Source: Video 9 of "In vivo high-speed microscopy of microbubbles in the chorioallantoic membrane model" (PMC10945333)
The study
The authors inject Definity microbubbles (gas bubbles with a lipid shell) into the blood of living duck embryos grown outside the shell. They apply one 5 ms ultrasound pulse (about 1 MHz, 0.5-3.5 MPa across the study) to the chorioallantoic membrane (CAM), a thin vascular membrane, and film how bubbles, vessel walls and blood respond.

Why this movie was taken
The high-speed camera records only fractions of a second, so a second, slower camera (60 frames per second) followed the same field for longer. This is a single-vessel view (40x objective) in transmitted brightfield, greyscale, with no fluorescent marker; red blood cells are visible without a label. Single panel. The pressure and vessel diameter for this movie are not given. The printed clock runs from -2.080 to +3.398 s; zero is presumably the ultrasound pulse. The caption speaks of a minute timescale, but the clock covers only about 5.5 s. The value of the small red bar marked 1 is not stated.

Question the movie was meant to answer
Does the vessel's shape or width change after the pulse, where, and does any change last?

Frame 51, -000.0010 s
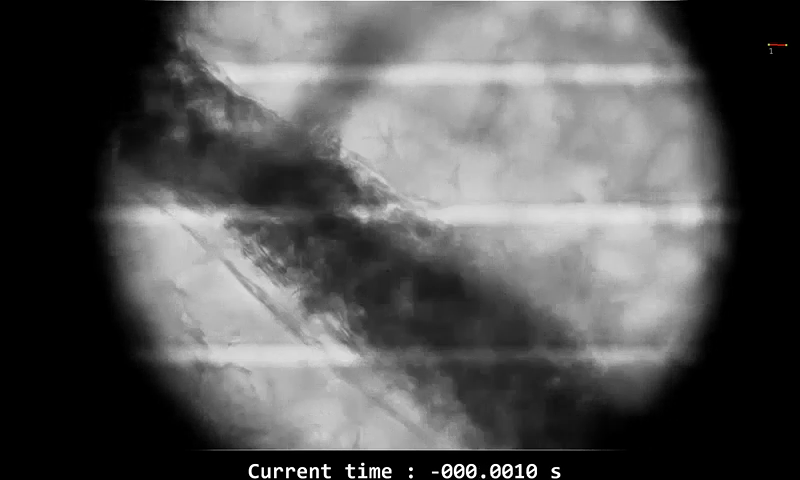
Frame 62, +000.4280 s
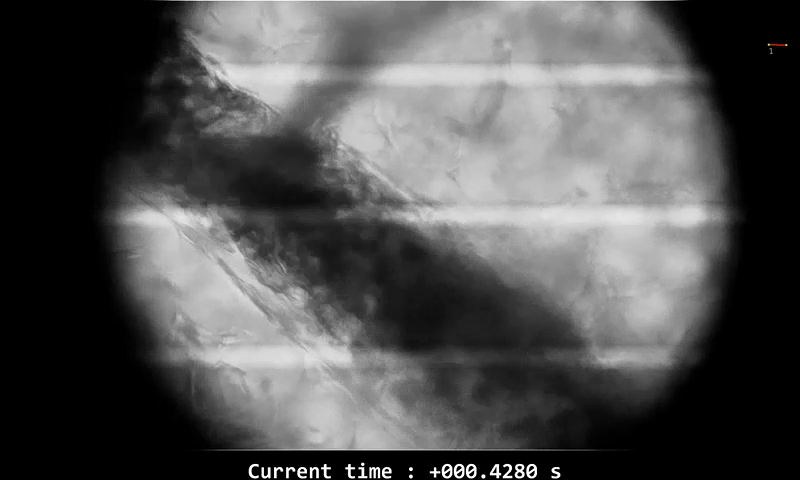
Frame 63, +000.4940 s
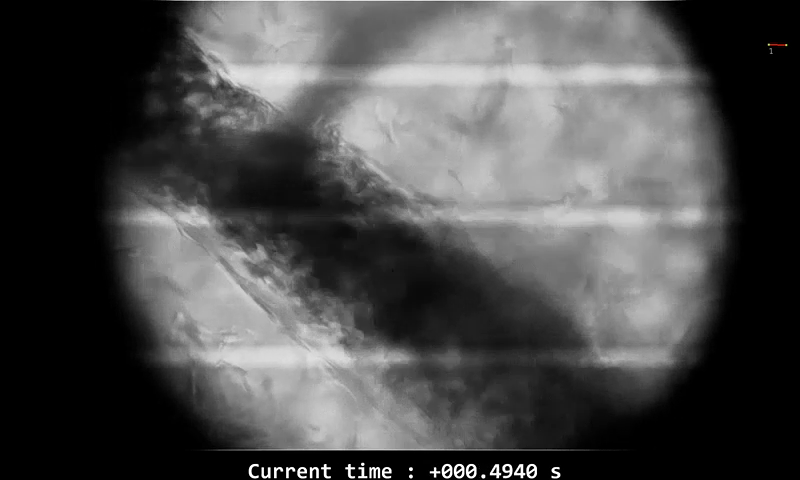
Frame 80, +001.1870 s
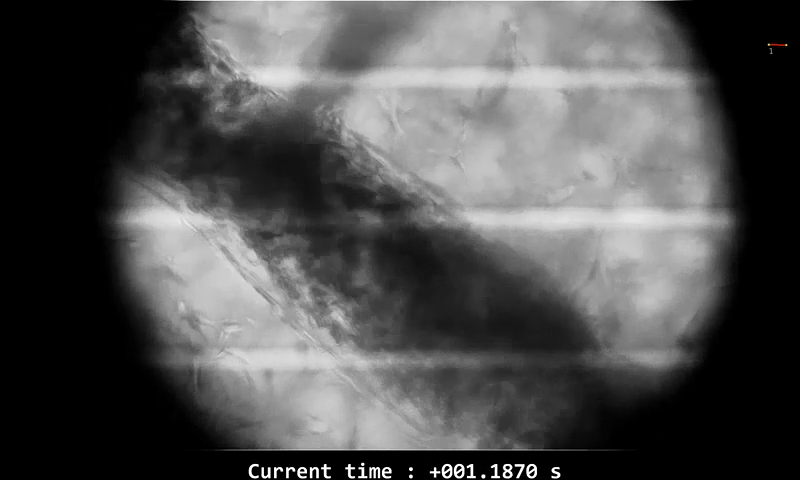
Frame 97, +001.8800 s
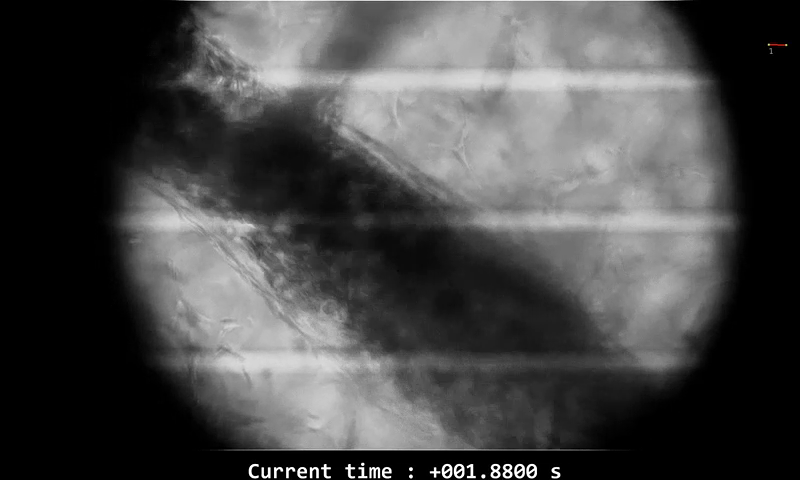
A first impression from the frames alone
The added dark width may be blood held in a wall or perivascular pocket rather than a wider flowing lumen. Seen: the dark column gains width almost only on one side. It jumps within 66 ms, creeps for about 2.6 s, then holds, and it covers the place where a pair of parallel strands flanked the vessel before the jolt. Red-cell movement can be followed along the lower margin and partly into the core, but the outer third is dark, smooth and nearly textureless. Inference: dilation fits, as does blood split into a perivascular or intramural space bounded by matrix, which would also expand on one side, push the stroma outward and plateau. The absence of spreading red cells argues against free rupture but not against a confined bleed. This matters because the caption reads the change as vasodilation.

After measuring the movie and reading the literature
Moving blood fills most of the added width
In the one vessel filmed, a duck-embryo vessel looks about 80% wider after one ultrasound pulse, almost all on one side, and red cells can be followed moving through roughly the inner 60-70% of that new width, so it is probably not mainly a stagnant pocket, although a still outer rim remains unexplained.

The first reader saw the dark blood column widen on the side-vessel side and asked whether the extra width is trapped blood. The decisive tests, labelled endothelium or depth sections, do not exist for this vessel, so what follows is one vessel, one pulse, in projection.

The widening is real. In 4 of 4 segments past the junction the column grows 78-86%: a jump across the 66 ms gap holding the pulse, then creep until about frame 115. Nearly all of it is at the outer edge. Parallel strands line the new edge and were later carried outward with it, so they are not buried; their initial jump could not be tracked. About 11 px may be bodily tissue shift.

A stagnant pocket predicts still blood beyond the old wall. There, static stroma before the pulse is replaced by texture moving to the upper left. All 42 outer band-windows between 86 and 128 px across have that sign, and 34 of 42 move at least 3 px per frame with at least twice the shuffled correlation. Speed falls smoothly, for example 18, 16, 10, 6 and 3 px per frame from 72 to 128 px across, with no step at the old wall near 80. The same tool class reads a dark pool in Video 13 as static beside a moving lumen; a second control, Video 7's clot, was slow but not static.

Several results go the other way. In the band starting at 128 px only 3 of 14 windows pass, leaving a near-static rim of about 20-32 px. Late in the film, correlation without removing the time mean finds a stationary pattern at 100-120 px. Single patches at 90-105 px move with the stream in 13 of 15 cases but against it in 2; at 120 px they are mostly still. Slow near-wall flow, wall structure, blur and a thin layer of held blood would all fit. A flowing false lumen is not excluded.

The paper already presents this vessel as sustained vasodilation in Fig. S7C, with the bubble marked on the widened side, and says most deformations are asymmetric. It shows no flow profile here. Pre-pulse shifts are mostly opposite in sign (85 of 96), so flow probably reversed; the paper ties sustained reversals to sustained leakage, so a leak outside the field is conceivable but untested.

Verdict: the widening is confirmed, the featureless static outer third is confirmed only for its outer rim, and a pocket as the main explanation is not supported. Whether the widening is active dilation or passive stretch is untested. Interest is low.

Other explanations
1) Stagnant intramural or perivascular pocket making up most of the added width: ~8%. For: one-sided, plateaus; static component in the late windows; Fig. S7C places the bubble apparently outside or at the margin of the original column on that side. Against: 34 of 42 outer band-windows carry movement.
2) Thin still blood layer, in the outer ~20-32 px rim or above/below the lumen: ~35%, compatible with the main claim. For: T 128 fails in 11 of 14; late zero-shift pattern. Against: slow flow at the wall, blur and wall structure read the same.
3) Flowing false lumen (dissection with re-entry): ~10%. Against: no septum or second velocity peak seen. Not excluded.
4) Focus, brightness or tissue shift as the whole cause: ~4%. For: focus change and ~11 px bodily shift. Against: former stroma gains moving cells and widening is ~70-80 px.

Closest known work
Nearest, opened: PMC10945333 (source). Same: this vessel and its widening, as vasodilation; asymmetric expansion called the majority. Different: no flow profile across this vessel (Fig. 5, caption only, maps another).
PMC9800738 (opened, passages): mouse tumour vessels, labelled plasma; vasodilation >=10%, deformation, flow reversal and leakage. No pocket-versus-lumen test in the passages read.
Not opened, abstracts only: PMC10887035, PMC7605868, PMC12486155.
Left as new: only a velocity profile across the added width of this one vessel, which supports the authors' reading.

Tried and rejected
Plain correlation without time-mean subtraction: works early, dominated by a zero-shift pattern late at T 100-120. Single patches: noisy late. Pre-pulse velocity: 85 of 96 band-windows (T -26 to 72) give positive shifts, opposite to the post-pulse sign, but values scatter and many are near the null; reversal is likely, not secured. First bar-drift measure hit its window edge; redone. Video 12 decodes with a millisecond clock, so it could not be the 60 fps clot control. Video 7's clot was not static. Last literature search found nothing closer.

